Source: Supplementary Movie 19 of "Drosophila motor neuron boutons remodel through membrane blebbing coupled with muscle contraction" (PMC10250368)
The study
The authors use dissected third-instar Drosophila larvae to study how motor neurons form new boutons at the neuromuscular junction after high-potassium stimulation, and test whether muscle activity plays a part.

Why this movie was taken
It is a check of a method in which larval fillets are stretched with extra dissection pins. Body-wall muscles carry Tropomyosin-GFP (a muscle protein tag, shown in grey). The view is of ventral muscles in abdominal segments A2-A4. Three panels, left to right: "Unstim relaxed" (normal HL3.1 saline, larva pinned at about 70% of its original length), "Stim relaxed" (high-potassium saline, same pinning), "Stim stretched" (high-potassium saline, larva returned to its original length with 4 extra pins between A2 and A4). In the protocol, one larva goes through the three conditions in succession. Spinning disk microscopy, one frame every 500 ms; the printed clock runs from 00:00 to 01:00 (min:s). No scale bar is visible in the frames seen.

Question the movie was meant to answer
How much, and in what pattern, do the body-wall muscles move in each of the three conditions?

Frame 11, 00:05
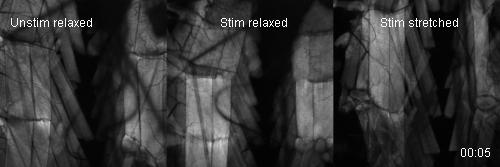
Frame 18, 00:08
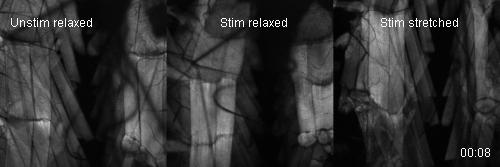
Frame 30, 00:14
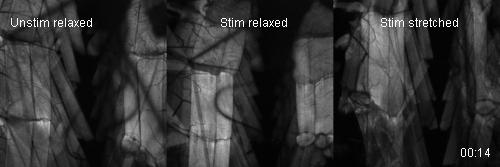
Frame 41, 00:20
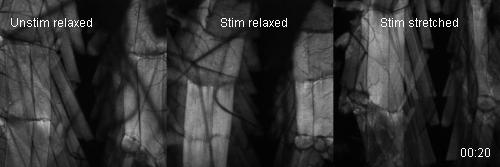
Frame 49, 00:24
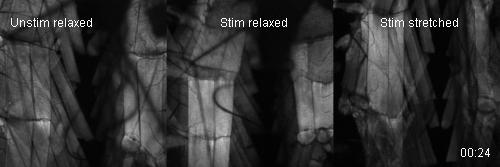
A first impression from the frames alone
Diagonal fibre pairs take strict turns: a period-2 alternation in side-by-side muscle cells. Seen: the border steps one way at about 00:08, the opposite way at 00:17, and keeps alternating at 00:24-00:27, 00:33, 00:42, 00:50-00:52 and 00:58, seven bouts with no repeat. In each bout one fibre of each in-series pair shortens by roughly a quarter or more while its partner holds, and the two parallel columns choose opposite winners. Established: adjacent ventral longitudinal fibres 6 and 7 share a motor neuron. If these fibres are that pair (inference, from one broad and one slim neighbour near the midline), a single command per segment should activate both, not one at a time. Inference: each fibre needs more than one 8.5 s cycle to recover (calcium store, membrane inactivation or stretch-dependent activation), so in-series cells compete and the last loser wins, much like cardiac alternans. Why the two columns choose opposite winners is unexplained; coupling through the shared border could set it.

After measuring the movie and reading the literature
Neighbouring larval muscle fibres take turns shortening
In one dissected fly larva bathed in high potassium, two diagonal pairs of neighbouring muscle fibres swapped which pair shortened most in all eight contractions seen in one minute; why is untested.

What could not be tested comes first: there is no calcium, voltage or force signal, no cut-nerve control and no second larva, so the cause is open.

What is seen is clear. In the high-potassium, relaxed panel the right-hand column holds two side-by-side longitudinal fibres in each of two consecutive segments, and shortens every 8.4 s. I tracked the borders in all frames. The border between the segments is stepped in each bout and the step reverses in 8 of 8 bouts (two cut off by the ends of the movie; chance 0.008, post hoc). In one kind of bout the upper slim and lower broad fibres shorten by 28-34% and 23-28% while the upper broad fibre changes by 3% or less; in the other the upper broad (18-22%) and lower slim (22-35%) shorten and the upper slim does not. Lengths within a diagonal correlate at 0.82 and 0.85, and both files of fibres lose similar total length each time. A correction: the lower fibres also shorten by up to 15% when they lose. At rest, a small step still reflects the last bout (7 of 7).

The left column gives only suggestive support. Muscle 6 of A3 is about 55 px in bouts 2, 4, 6 and 64 px in 1, 3, 5 in my trace. But the authors' own hand-measured curve, which matches it (correlation 0.64, best at zero lag), dips in both kinds of bout and has weak two-bout periodicity (0.18). Left bouts average 9.7 s and drift by 12 frames against the right, though single intervals overlap.

I favour slow, roughly 17 s recovery cycles in each fibre with in-series fibres opposing each other. The side-by-side fibres are probably muscles 6 and 7, which share a motor neuron; that identification is inferred. Two rivals stay serious: local neural drive, since the isolated cord makes waves every 8.1 s and can be left-right asymmetric (PMC4637366); and a mechanical see-saw among fibres that are all active, favoured by the residual step and the partial shortening of losers. Cardiac alternans is only an analogy.

The paper reports rhythmic contractions and plots muscle 6 of A3 in Fig. 6b, apparently from the left column of this movie. One fibre's part of the pattern is therefore printed, without comment. Turn-taking between fibres was not found in Figs 6 and 7, the text passages or the supplements searched by keyword, nor in nine literature searches. Supplementary Figs 22 and 25 were not viewed as images.

Next: muscle calcium in all four fibres, longer records in several larvae, and cut motor nerves in the same saline.

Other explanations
1. Neural drive, by different motor neurons or local axonal firing (about 28%). For: the CNS is left in place in the paper's larval dissections (not stated for this assay); isolated CNS forward waves recur every 8.1 +/- 2.8 s, near the 8.4 s bouts, and left-right asymmetric activity exists (PMC4637366), so the left-right drift does not exclude it. Against: no program splitting 6 from 7 diagonally was found.

2. All four fibres active every bout, with a mechanical see-saw or leftover slack deciding who shortens (about 22%). For: equal column totals each bout; losing lower fibres still shorten by up to 15%; residual step at rest. Against: the bias must reverse every bout, which leftover slack alone need not do.

3. Tilt, focus or sliding layers (about 4%). Against: sharp 6-10 px steps reversing sign while both column totals stay equal.

4. Chance in a short record (about 1%): p about 0.008, post hoc.

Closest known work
Nearest opened: PMC10250368 (source): same recording, rhythmic m6 contraction in high K+, one fibre followed. Left as new: turn-taking between diagonal pairs of four fibres in one column.

PMC4637366 (opened): isolated larval CNS, waves every 8.1 s and bilateral asymmetry; similar interval, but neuronal, with no split between neighbouring muscles in the passages read.

PMC13615696 (opened; my keyword search found no match): muscle calcium imaging during rolling; only the abstract informs this report.

Openings of abstracts only: PMC7573238 (excitation-contraction coupling in larval muscle), PMC7532212 and PMC6597731 (spontaneous oscillation of sarcomeres within a fibre or myofibril), PMC6709223 (activity-induced boutons).

Lead from memory, not found in the search: electrical coupling of longitudinal muscles across the larval segment border, expected to synchronise rather than oppose in-series fibres.

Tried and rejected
Duplicate or looped frames: none. First slim bottom trace jumped to the round bodies and gave false SL lengths; redone with a constraint. Automatic top border of the left slim fibre follows a crossing dark line; not used. Left-column bright spots as a marker: bouts at 22-26, 65-68, 101-103 but also other frames; too patchy. Left bottom-border step as a marker: 4.9, 14.3, 15.2 px against 4.3, 3.0, 2.5; the first does not separate. Movies 1 and 18 as replicates: rejected on scale/motion. Left-right drift as proof against neural drive: too weak, intervals overlap.

